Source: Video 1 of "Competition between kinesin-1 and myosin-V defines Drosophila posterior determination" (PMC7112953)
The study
The authors alter motor proteins and microtubules in Drosophila ovaries, by genetics and with light, and test how this affects where the RNA-binding protein Staufen is found in the oocyte.

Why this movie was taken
It tests the optogenetic tool (iLID) used later in the study. Dissected live ovary tissue in halocarbon oil expresses two constructs: LifeAct-HA-SsrA, which carries an actin-filament-binding peptide, and Klp10A-GFP-SspB, a microtubule-depolymerising kinesin-13 tagged with GFP. SsrA and SspB are designed to bind each other under blue light. The exact genotype and stage are not stated for this movie. Single greyscale confocal panel, presumably the GFP signal of Klp10A. Blue light (488 nm) is given to the whole field, not to a local spot; a blue box at upper right is the mark for 488 nm light and is not a region of the tissue. Samples were kept in the dark before imaging. The printed clock runs from 0 to 120 sec. Scale bar 50 µm. No structures are labelled.

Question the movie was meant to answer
Does the distribution of Klp10A-GFP-SspB change under global blue light, and if so where and how fast?

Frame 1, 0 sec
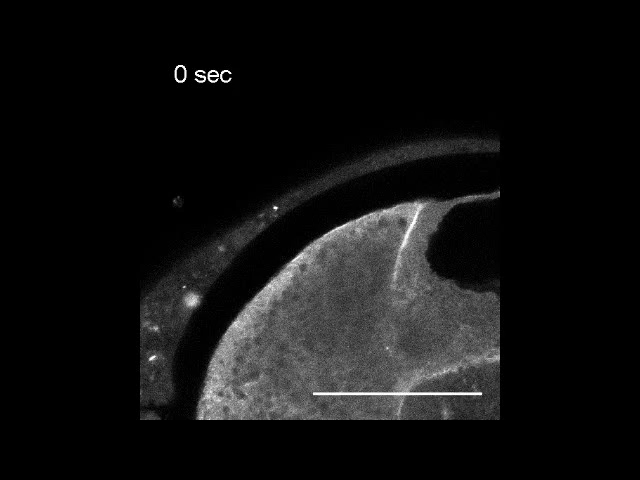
This is part of a Drosophila egg chamber: an oocyte joined to its sister nurse cells, enclosed by somatic tissue. The oocyte is the large cell whose cytoplasm is dotted with dark inclusions, probably yolk or lipid. Two nurse cells adjoin it; one shows a large nucleus that excludes Klp10A, and the other contains less Klp10A. The dark band around the germline, about 8–12 µm thick, is most likely follicle epithelium without the construct. The dim tissue outside it is probably sheath or neighbouring tissue, whose signal could be background or weak expression.

Nurse cells feed RNA, protein and organelles to the oocyte through actin-lined ring canals. Inside the oocyte, microtubules carry motor-driven cargo such as Staufen and support cytoplasmic flow, while an actin cortex underlies the membrane. Klp10A removes tubulin from microtubule ends. LifeAct-SsrA should sit on actin, so blue light should draw Klp10A-SspB out of the cytoplasm onto the cortex, cell borders and ring canals. This movie tests that recruitment, not microtubule loss, since no microtubules are labelled.

At the start, Klp10A is mostly a diffuse cytoplasmic pool shared by oocyte and nurse cells, but it is already enriched along the oocyte cortex and nurse cell borders. That may reflect dark-state binding, Klp10A's own localisation, or recruitment during the first scan, because 488 nm light both excites GFP and activates the pair. Recruitment must therefore be judged against this baseline.

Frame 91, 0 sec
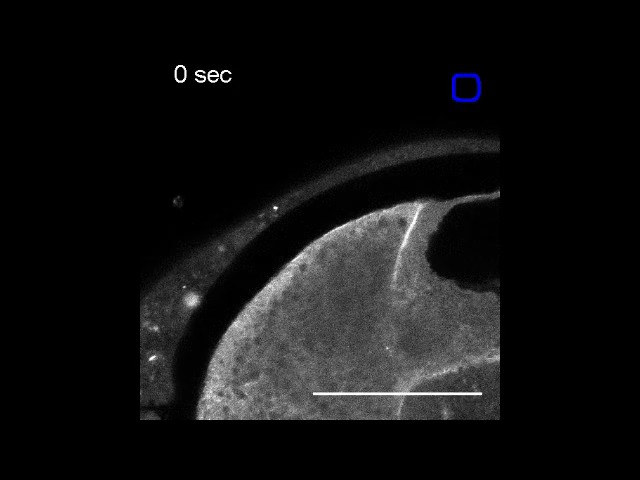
The egg chamber shows no change. Klp10A keeps the same distribution in oocyte and nurse cells: a diffuse cytoplasmic pool, with enrichment at the oocyte cortex and along the nurse cell borders. The clock stays at 0 and the tissue looks the same down to its fine grain, so this is probably one image held on screen. It therefore cannot show that Klp10A is stable in the dark, only what the starting point is.

What is new is the mark for 488 nm light over the whole field. In iLID systems generally, blue light loosens a helix in the light-sensing domain within seconds and exposes SsrA to SspB. If that works here, diffusing Klp10A-SspB should be captured wherever LifeAct holds SsrA on actin. The informative result would be a rise at cortex and borders together with a fall in the cytoplasm, since bleaching alone would dim both.

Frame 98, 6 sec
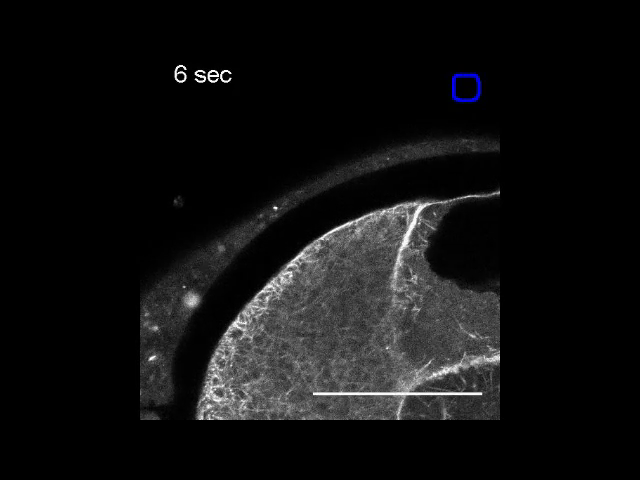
Klp10A is moving out of the soluble pool and onto a filament network within seconds of blue light. By 2 sec the oocyte cortex has resolved from a smooth haze into a dense mesh around the dark inclusions, with finer strands deeper in the oocyte. The nurse cell borders brighten, and spikes appear between one border and the nucleus. By 6 sec the same filaments are sharper, while the cytoplasm beside the nurse cell nucleus and between the oocyte strands has lost about 7%. This opposite change argues for recruitment rather than bleaching.

The oocyte responds first: its filaments become visible in the first 2 sec and strengthen clearly again by 6 sec, fast enough for capture of Klp10A from very short distances. In HeLa cells, iLID recruitment to the plasma membrane has a half-time of about 5 sec (PMC10393062). The nurse cell pool has hardly begun to empty, with only 1–2% gone by 2 sec, probably because its main binding sites lie at distant borders. The filaments are probably pre-existing LifeAct-decorated actin being revealed, since they brighten in place. Klp10A could itself bind microtubules, but the light-triggered onset and enrichment at cortex and borders favour actin. The follicle layer gains nothing, consistent with expression that spares it.

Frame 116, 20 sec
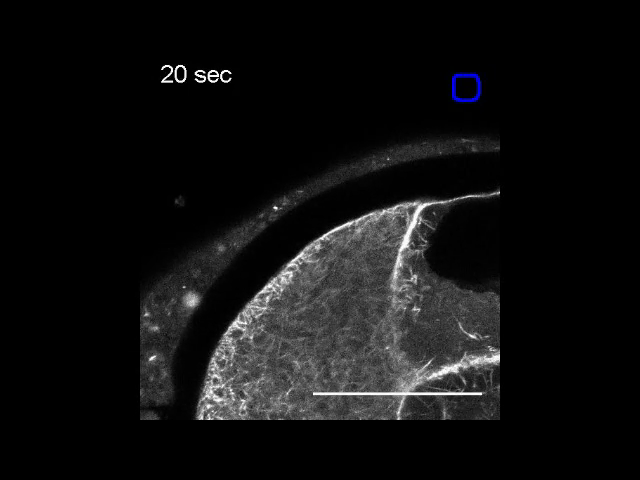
Klp10A recruitment has split into two tempos. In the oocyte it slows: the strands and cortical mesh gain only a little more contrast and the cytoplasm between them loses only a few percent, probably because most free Klp10A near this dense actin has been captured. In the nurse cells transfer continues at nearly its full pace: the cytoplasm beside the nucleus falls from about 93% to 80% of its starting level, while the border between the two nurse cells brightens strongly and a curved bundle reaches a clear peak. Bleaching may add to the dimming, but it cannot explain filaments that gain signal. Supply by diffusion from further away would explain why nurse cells lag.

The border spikes and the curved bundle hold their positions and shapes, supporting recruitment to existing actin rather than new filament growth. The oocyte's finer strands also largely keep their pattern. Nothing here reports microtubule loss.

The follicle layer stays dark, but a few faint streaks have sharpened in the dim tissue outside it. They could reflect weak expression of the pair there, or structures entering focus, so strict germline restriction is not shown.

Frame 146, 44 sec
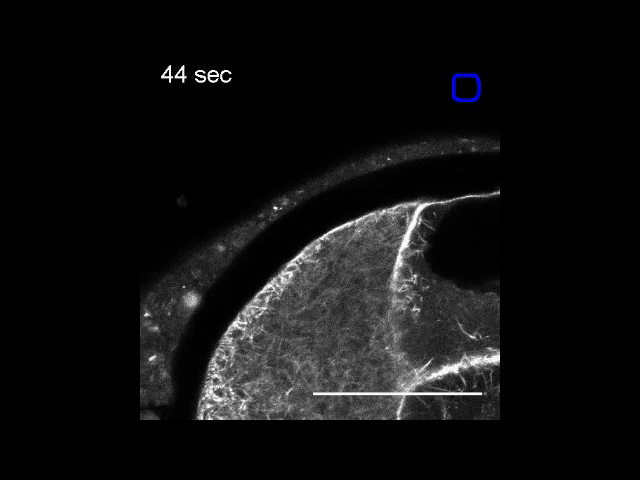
Klp10A is near a steady distribution in the oocyte but not in the nurse cells. Between 20 and 44 sec no new class of structure becomes labelled, yet the nurse cell cytoplasm below the nucleus loses about a quarter of its remaining signal, falling from about 80% to 61% of the start. The border between the nurse cells keeps brightening, although it nears the display limit. The oocyte as a whole dims by only about 1%, so bleaching alone cannot explain the nurse cell loss; continued capture, including at borders outside this section, fits better.

The nurse cell spikes and curved bundle stay in place, and the strands deep in the oocyte keep most of their arrangement, with only slow shifts. This fits anchored bundles in the nurse cells and a slowly moving mesh in the oocyte. In other work, oocytes up to stage 10A contain a cytoplasmic actin mesh built by Cappuccino and Spire that nurse cells lack (PMC2034408), a plausible identity for these strands. If so, a mesh throughout the oocyte offers nearby binding sites, whereas nurse cell Klp10A must diffuse to the border. Global light concentrates Klp10A most strongly at the oocyte cortex but also holds some throughout its cytoplasm, so recruitment is not purely cortical.

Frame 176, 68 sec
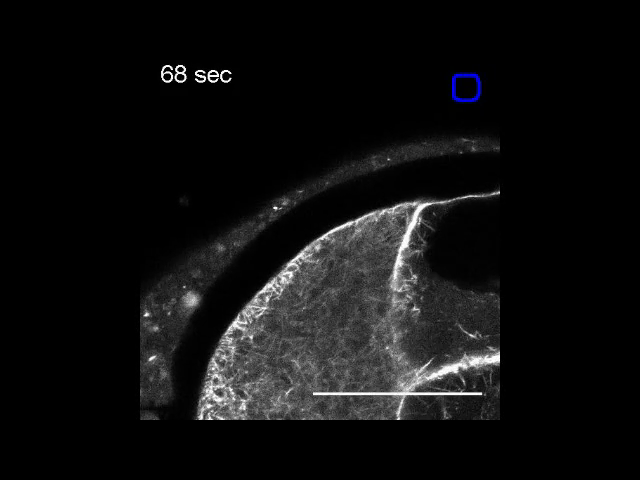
Klp10A now holds a near-steady distribution in the oocyte, while the nurse cell pool is still emptying. From 44 to 68 sec the oocyte cortical mesh, nurse cell borders and curved nurse cell bundle keep their labelling, and no new class of structure appears. The nurse cell cytoplasm falls from about 61% to 50% of its starting level, against about 1% for the oocyte as a whole, so ongoing transfer remains more likely than bleaching alone. The border between the nurse cells rises only slightly, but its brightest parts are already at the display limit and hide further gain.

A steady pattern need not mean that the molecules are fixed. In other work LifeAct unbinds from actin in under a second (PMC7842966), so Klp10A probably keeps cycling on and off while continuous light keeps SsrA exposed. This movie cannot measure that exchange.

The strands deep in the oocyte mostly keep their arrangement, shifting slowly, and the nurse cell bundles stay anchored, apart from small shifts in the spikes where the nurse cell borders meet the oocyte. Actin thus carries bound Klp10A with no visible collapse of the mesh or cortex.

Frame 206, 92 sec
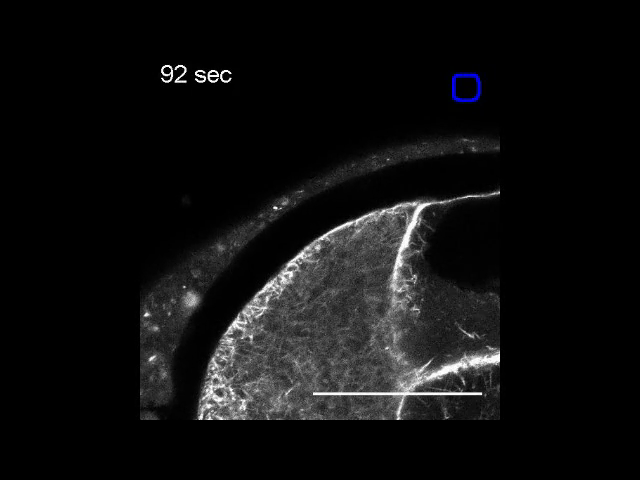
Klp10A stays at its recruited plateau in the oocyte, and the nurse cells are now approaching theirs. From 68 to 92 sec the oocyte cortex, nurse cell borders, spikes and curved bundle keep their labelling, and no new class of structure gains it. The nurse cell cytoplasm falls more slowly, from about 50% to 44% of its starting level, while the oocyte as a whole loses about 1%. The outer tissue shows no consistent dimming, so it gives no support for bleaching as the main cause; capture at the borders probably continues at a falling rate.

The oocyte's actin is slow to rearrange while Klp10A is bound. Strands deep in the oocyte shift only slightly, and the cortical mesh keeps its outline and the cage-like labelling around inclusions. The nurse cell spikes remain anchored at their bases, with small movements at most. The cortex is therefore probably a stable zone of capture, although a stable pattern does not exclude subunit turnover within filaments. Retention here occurs under continuous light, so it says nothing about how quickly Klp10A would be released in the dark.

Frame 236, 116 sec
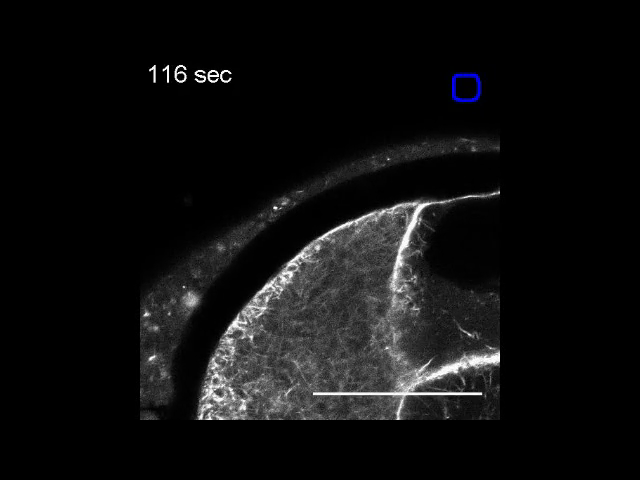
Klp10A stays at its recruited plateau in the oocyte. From 92 to 116 sec, the oocyte cortex, nurse cell borders, spikes and curved bundle keep their labelling. The nurse cell cytoplasm still drifts down, from about 44% to 39% of its starting level. The redistribution was therefore largely complete in the oocyte within about 20 sec, whereas the nurse cell pool took about 30 sec to lose half of what it loses in the movie and only now levels off. Late bleaching may contribute to this small loss.

The oocyte's inner actin largely holds its arrangement. Deep in the oocyte, a thin, straight strand stands out more clearly at about 100–104 and 112–116 sec, but a fainter line lies in the same place in earlier scans, so this is not a newly formed filament. More bound Klp10A, slight bundling or a small change in focus could make it clearer; one optical section cannot separate these. The cage-like cortical mesh around the inclusions also keeps its pattern.

Klp10A can thus be concentrated on actin quickly, most strongly at the cortex. Whether it depolymerises microtubules there, and how fast it leaves in the dark, remain untested here.

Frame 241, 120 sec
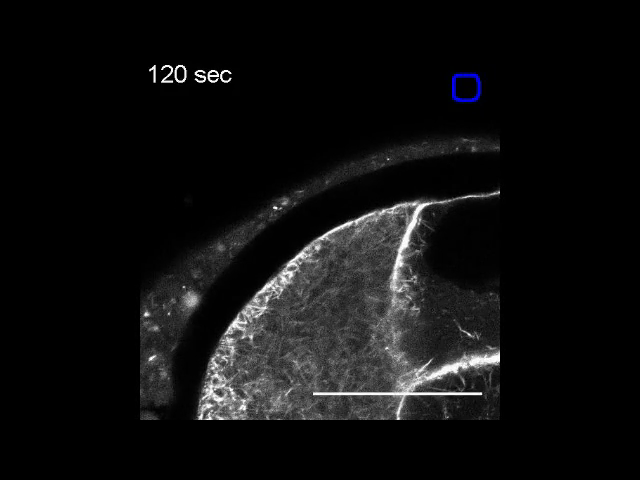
Klp10A ends the movie still at its recruited plateau: over these last 4 sec the oocyte cortex, nurse cell borders, spikes and curved bundle hold their labelling, with no detectable further loss from the cytoplasm.

The oocyte's deep actin also holds its pattern. The thin, straight strand looks fainter in the last two scans, and its inner end merges into a brighter tangled patch, but a line remains detectable in the same place. Its clarity varied from scan to scan before this as well, so the fading is better read as a fluctuation near the limit of detection than as loss of the filament. Slight movement in depth, changing Klp10A occupancy or noise could each produce it. The cortical cages and the nurse cell bundles barely move over the same interval.

Overall, Klp10A moves onto actin within seconds in the oocyte and over tens of seconds from the nurse cell cytoplasm, and it stays there under continuous light on a network that rearranges only slowly.

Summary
In this egg chamber, the oocyte and its nurse cells carry LifeAct-SsrA, which marks actin, and Klp10A-SspB, a kinesin that would be captured there once blue light exposes SsrA. At 0 sec Klp10A is mostly a diffuse cytoplasmic pool, already somewhat enriched at the oocyte cortex and nurse cell borders. Within 2 sec of light, and clearly by 6 sec, it decorates a dense cortical mesh around the oocyte's inclusions, the nurse cell borders with their spikes, and finer oocyte strands. The oocyte is near its final pattern by about 20 sec. The nurse cell pool empties more slowly, to about 80% of its starting level at 20 sec, 61% at 44 sec and 39% at 120 sec, while the border between the nurse cells brightens. The cortical mesh, nurse cell bundles and most deep oocyte strands keep their arrangement throughout. The follicle layer stays dark; a few faint streaks sharpen in the tissue outside it. Light thus probably reveals existing actin by loading Klp10A onto it.

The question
Yes: Klp10A leaves the soluble pool for the oocyte cortex, nurse cell borders and spikes, and a weaker network inside the oocyte. Filament labelling gains about two-thirds of its final contrast by 6 sec and nearly nine-tenths by 20 sec, but the nurse cell cytoplasm reaches half of its total loss only at about 32 sec and levels off near the end. The 0, 6 and 44 sec frames show filaments gaining signal as cytoplasm loses it, which bleaching cannot produce; 92 and 120 sec show retention. The movie answers where and how fast clearly for this one sample. It only partly establishes the mechanism: actin is not independently labelled, no control lacking SsrA is shown, and the dark state is uncertain. Microtubule loss and reversal in darkness are untested.

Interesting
1. The cortical mesh is several micrometres deep along much of the oocyte but thins to a line toward the nurse cell junction. Actin cages around inclusions could hold them or resist flow regionally. The pattern is clear, its function a guess. Phalloidin staining with yolk and lipid markers, then disrupting actin, would test it.

2. Nurse cell cytoplasm empties slowly but deeply, to about 39% of its start, still well above the Klp10A-free nucleus; the oocyte interior responds within seconds and keeps about 78%, much of it on strands. The oocyte probably has actin binding sites throughout, as its known cytoplasmic mesh is absent from nurse cells (PMC2034408), so nurse cell Klp10A must diffuse to the borders. Confidence is moderate, since expression and thickness may differ. Compare LifeAct and Klp10A ratios, and repeat in *cappuccino* or *spire* mutants.

3. The deep oocyte mesh keeps most of its pattern for two minutes, with slow shifts; one straight strand flickers in clarity but stays in place. Oocyte actin normally moves by flow and active diffusion (PMC5688094), so this mesh may be quiet at this stage, or LifeAct or bound Klp10A may steady it; confidence in the cause is low. Fast volumetric imaging of actin with flow tracers, with and without recruitment, would separate these.

